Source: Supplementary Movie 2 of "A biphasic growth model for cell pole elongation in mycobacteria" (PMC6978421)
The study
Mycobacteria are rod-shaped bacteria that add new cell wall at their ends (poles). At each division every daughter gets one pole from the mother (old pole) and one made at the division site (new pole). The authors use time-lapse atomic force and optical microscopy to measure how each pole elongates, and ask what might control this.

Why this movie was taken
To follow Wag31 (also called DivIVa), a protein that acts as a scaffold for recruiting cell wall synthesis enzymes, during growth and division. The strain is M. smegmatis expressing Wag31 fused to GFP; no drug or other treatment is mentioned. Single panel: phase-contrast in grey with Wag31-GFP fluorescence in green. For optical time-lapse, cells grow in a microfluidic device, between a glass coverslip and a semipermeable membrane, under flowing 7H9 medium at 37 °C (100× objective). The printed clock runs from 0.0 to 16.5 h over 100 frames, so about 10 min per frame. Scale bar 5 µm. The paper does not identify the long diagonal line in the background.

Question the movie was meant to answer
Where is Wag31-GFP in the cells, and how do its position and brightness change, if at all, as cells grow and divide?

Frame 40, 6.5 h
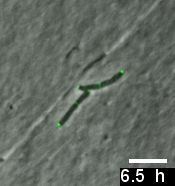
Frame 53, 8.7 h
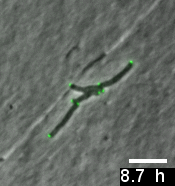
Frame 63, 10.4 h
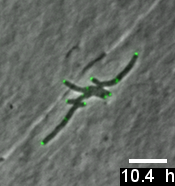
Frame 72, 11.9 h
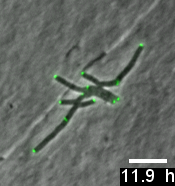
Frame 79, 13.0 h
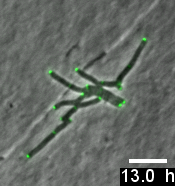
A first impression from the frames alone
A newborn pole grows in two phases, nearly still and then fast, while its Wag31 builds up. Frames: after separation (7.2-7.7 h) the newborn pole barely advances until about 9.0 h, then moves at about 0.8 µm/h, while the old pole advances throughout. Its Wag31-GFP climbs from about 70% to 80-90% of the old pole's. The starting cell's upper pole shows a similar delay in the first hour (frames 1-8). Inference: Wag31 is at the pole throughout the slow phase, so a later step (amount, synthase recruitment, wall maturation) probably releases fast growth. The alternative is one slow continuous ramp that looks biphasic because there are few time points.

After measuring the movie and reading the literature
New bacterial ends wait before growing fast
In one clearly measured mycobacterial cell, the freshly made end barely grew at first while the protein Wag31 collected there and then grew fast, which is the main result the source paper already reports.

Mycobacteria lengthen only at their ends, and each division leaves a daughter with one established end and one newly made. The first reader saw a new end sit nearly still, then grow fast, while Wag31-GFP built up on it.

What speaks against it comes first. Of eight newborn ends I tracked, only the named one is nearly still after visible splitting. The claimed repeat in the lower outer pair fails: those ends move at about 0.6 µm/h from the moment they split, and their still phase lies earlier, while the siblings are joined. The starting cell's upper end stalls early, but its curve is smooth and drift is greatest there. Both old ends also prefer a small break, so a better two-line fit alone proves little.

For the named end the change is large: 0.11, then 0.84 µm/h, breaking at 9.0 h, against about 0.8 µm/h for the old end of the same cell. Because a spot's path can be bent by pushing, I measured whole-cell length, and the step holds in 2 of 2 outer cells: 0.96 to 1.74 and 0.99 to 1.76 µm/h at 9.2 and 9.5 h. This is what switching on a second end would give. Whether the change is a switch or a quick ramp is less sure: over longer or shorter windows smooth curves sometimes fit as well or better.

Wag31 on the named end was 56-60% of the old end's signal at splitting, about 65% at take-off and 85-97% later. Midcell Wag31 first appears near 5.5-5.8 h, so the delay is a little over three hours. Movie 3 shows one similar stay-then-move pole, by eye only; Movie 1 was not measured.

The source paper is about exactly this. It names it new end take off, reports about 0.15 then 0.61 µm/h after about 2.9 h, compares growth models, and plots Wag31-GFP reaching about 70% of its final level before take-off, citing this movie. Its sibling-removal experiments argue against contact as the sole cause, which this movie cannot do, since ends here begin to move about when siblings slip apart.

The reader's inference that a step after Wag31 arrival releases growth is untested. Wag31 is present early but still rising, so amount and later maturation are not separated, and the paper leaves the trigger open. Later work cites the delay and shows that a Wag31 mutation impairs the new end. The main case is sound and is already the paper's headline; nothing new remains.

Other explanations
1. Continuous ramp: disfavoured for A and the upper cell's length to frame 76, but ties or wins for A to frame 100, D, the starting cell and the lower cell to frame 70. About 30% as the true curve shape. The paper's AFM residuals favour two lines. 2. Sibling contact blocks or hides growth: NOT excluded by this movie; 4 of 4 poles counted from the septum start moving about when the siblings slip apart. The paper's sibling lysis and removal keep a lag (Fig 4), so about 7% as sole cause. 3. Drift, pushing or rotation: can distort the image-frame poles B, C, D and N1a/b; cannot explain the length step in 2 of 2 cells. Below 3% for A. 4. Display saturation or bleaching causing the Wag31 rise: few saturated pixels and the old pole does not fall; below 5%, though overlay scaling makes the ratios approximate.

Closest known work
Nearest: PMC6978421 (source, opened), the same result, strain and movie; nothing is left as new. PMC9878328 (passages opened): cites the new-pole delay; Wag31 L34A has ~76% less new-pole elongation with normal old pole; no take-off time course in the passages read. PMC9836265 (passages opened): new pole does not elongate after division, later gains Wag31-mRFP and HADA. PMC5596344 (passages opened): new-pole wall synthesis matures over the cycle in M. tuberculosis; Wag31 accumulation proposed. PMC9678360 (passages opened): LamA/PgfA, different needs of new and old poles. PMC6644302 (passages opened): DivIVA in de novo rod formation; different setting.

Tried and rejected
Duplicate frames: no zero-difference pair. Lower outer pair as a slow phase in frames 78-91: rejected. Starting cell as a second sharp break: rejected, smooth curve better. First-division poles' 10.3 h change as take-off: rejected, they are already fast and both old poles change slightly at about the same time, suggesting a shared cause. BIC preference alone as proof of a switch: rejected by the old-pole control.

